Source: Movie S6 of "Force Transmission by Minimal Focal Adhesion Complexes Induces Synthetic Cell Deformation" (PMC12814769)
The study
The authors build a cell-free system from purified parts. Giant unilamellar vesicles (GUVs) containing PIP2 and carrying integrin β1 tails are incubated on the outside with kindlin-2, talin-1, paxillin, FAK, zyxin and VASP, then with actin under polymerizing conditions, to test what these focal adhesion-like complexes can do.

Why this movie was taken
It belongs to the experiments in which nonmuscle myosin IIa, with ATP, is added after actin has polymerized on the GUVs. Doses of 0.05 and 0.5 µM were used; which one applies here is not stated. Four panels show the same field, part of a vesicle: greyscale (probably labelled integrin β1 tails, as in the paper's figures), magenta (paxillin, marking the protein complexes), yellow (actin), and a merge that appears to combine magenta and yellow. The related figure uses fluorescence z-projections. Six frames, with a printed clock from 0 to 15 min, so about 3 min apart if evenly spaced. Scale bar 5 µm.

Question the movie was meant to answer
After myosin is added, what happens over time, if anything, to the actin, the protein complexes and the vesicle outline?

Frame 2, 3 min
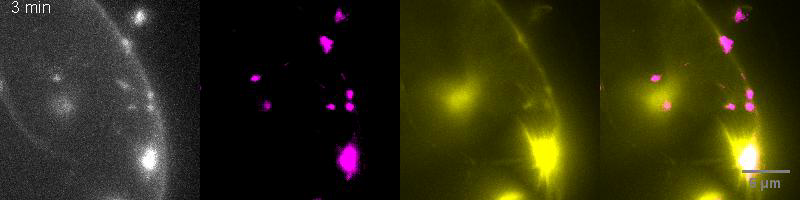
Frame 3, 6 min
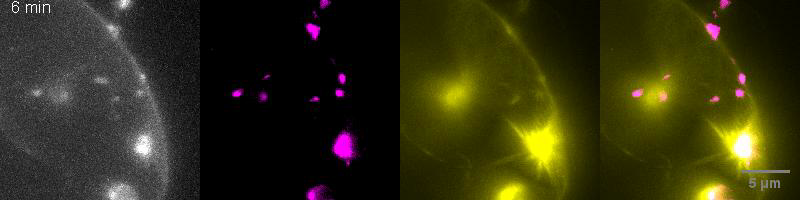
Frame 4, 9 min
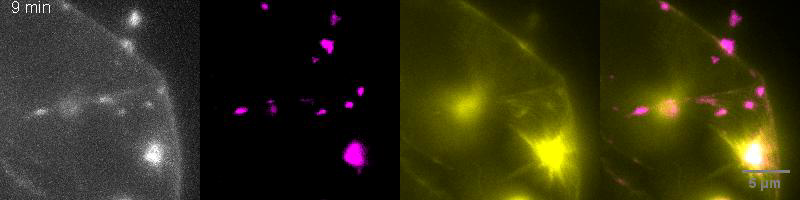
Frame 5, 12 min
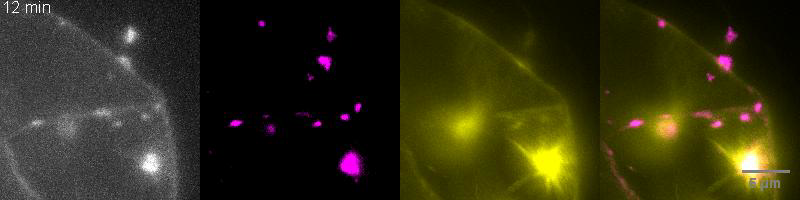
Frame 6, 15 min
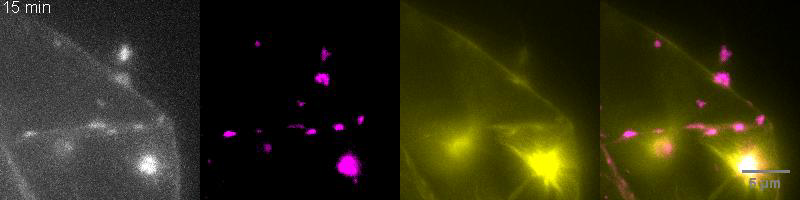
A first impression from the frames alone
The cluster row lengthens along the fold while the surface shortens across it. Seen: the distance between the end clusters of the row grows from roughly 11 µm at 6 min to 12.6 µm at 9 min and nearly 14 µm at 15 min (my reading of the contact sheets). Over the same time the upper membrane complex closes on the aster and actin brightens along the fold. Inference: a contractile cable lying along the fold should shorten the row. Here the main shortening is across it, so the actin strand may be gathered passively or held taut while contraction acts mainly between the aster and the upper membrane. This resembles convergence and extension of the surface. Early lengthening may be rotation into view; the 12 to 15 min step is harder to explain that way because the large complex barely moves.

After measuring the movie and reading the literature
Cluster row only seems to stretch at rim
In one contracting vesicle a row of adhesion clusters looks as if it lengthens in flattened images, but after the fold forms most of the row keeps its length and only the gap at the vesicle's edge widens, where viewing angle alone could do it.

The cause of the apparent lengthening could not be tested: it needs depth data, and both attempts to recover depth failed. What follows concerns one row in one vesicle treated with 0.5 µM myosin, seen in flattened images.

The first reader saw the row of clusters along a fold lengthen while the surface shortened across it, and proposed something like convergence and extension. The end-to-end growth is there: 12.1, 13.8, 14.0, 15.1 µm at 6, 9, 12, 15 min. But it is not shared along the row. From 9 to 15 min the end-to-end distance grows 8-9%, while the distance to the second cluster from the corner grows 0.4-1.9% and that to the middle cluster 0.9-2.6%. This holds in 4 of 4 measurements (paxillin and integrin channels, movies S6 and S4), although all come from one recording. The 12-15 min step, which the reader thought hardest to explain, is mostly in the last gap, at the corner (+0.76 to +0.77 µm of about +1.0).

The corner cluster keeps its distance to the upper complex and the next membrane cluster, so it moves with the upper outline. The shortening across is also real in projection (upper complex to aster 13.2 to 9.8 µm) and lies between corner and aster; before 6 min that distance was rising.

My reading, about 65%, is a projection effect at the rim: the row turns into view up to 9 min, and later the corner shifts as the crease sharpens. Evidence against a simple version: the inner row still grew 2-4% from 6 to 9 min, a spherical depth correction did not make the row constant, and the row hardly turns in the plane after 9 min, so the last step could be a real local opening (about 20%). Extension of the whole row is not supported.

In the one independent myosin-treated vesicle, S3, at the lower dose, neither measured row lengthens after 9 min (0 of 1), though one pair lengthened by 4 px from 6 to 9 min. S5 is a crop of S3.

The paper says complexes move closer together and align along folds and shows this field in Figure 4d; it does not measure row length. Figure S5 does not bear on it. Known work covers folding of contractile actomyosin sheets, vesicle deformation by myosin and extensile actin clusters on flat bilayers. Nothing new is established. Whether the actin strand along the fold pulls or is carried passively remains open.

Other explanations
1. Convergence and extension of the whole row or surface (about 5%). For: L-C grows while U-Ast falls, and L-B grows 2-4% from 6 to 9 min. Against: from 9 to 15 min L-C grows 8-9% while L-A grows 0.4-1.9% and L-B 0.9-2.6%; no lengthening from 9 to 15 min in S3.
2. A real local widening of the A-C gap by about 0.8 µm at 12-15 min, by sliding or unfolding at the crease (about 20%). For: same size in both channels and files, and the row hardly turns then. Against: one step, one vesicle, at the rim, no depth.
3. A mixture of turning into view up to 9 min and real local change afterwards (about 8%).
4. Mistaken identity or centroid noise (about 2% for 6-15 min). Against: a check repeats the distances in the integrin channel (centroids searched around the paxillin positions, so not fully independent).
5. Whether the actin strand on the fold is taut, passive or contractile: not testable here. Fold actin rises in S4 (profile peak 76, 93, 116 at 9, 12, 15 min), but the nearly constant saturated fraction suggests per-frame display scaling and the bright aster approaches.

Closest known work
PMC12814769 (source, opened): same vesicle; folding, alignment, complexes moving closer. Does not report lengthening.
PMC6018151 (opened, passages): contractile actomyosin sheets buckle into folds. Nearest for contraction-driven folding; differs in being free gel sheets without vesicle or clusters.
PMC11236970 (opened, passages): myosin-driven vesicle shape change depends on actin architecture and no-slip coupling; cortex is inside, no cluster tracking.
PMC7846802 (opened, passages): nonmuscle myosin II with VASP-tethered actin on flat bilayers gives extensile swelling clusters fed by monomers; a different process, with no fold and no cluster row.
Left as new: nothing established; only the untested possibility of a local opening at the crease.

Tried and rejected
Spherical depth correction: median outline residual 2.5 px at 0 min but 11 px at 15 min, unstable at the rim, and L-A not constant. Rigid 3D rotation fit: fits (0.3-0.5 px, about 20-30 degrees for the sets including C), but simulated convergence-extension with no rotation fits nearly as well (0.18-0.26 px uniform, 0.60-0.69 px heterogeneous), so it cannot discriminate. A first run of that fit printed nothing. Actin brightness not used because of likely per-frame scaling. Second-channel repeat was run and kept.

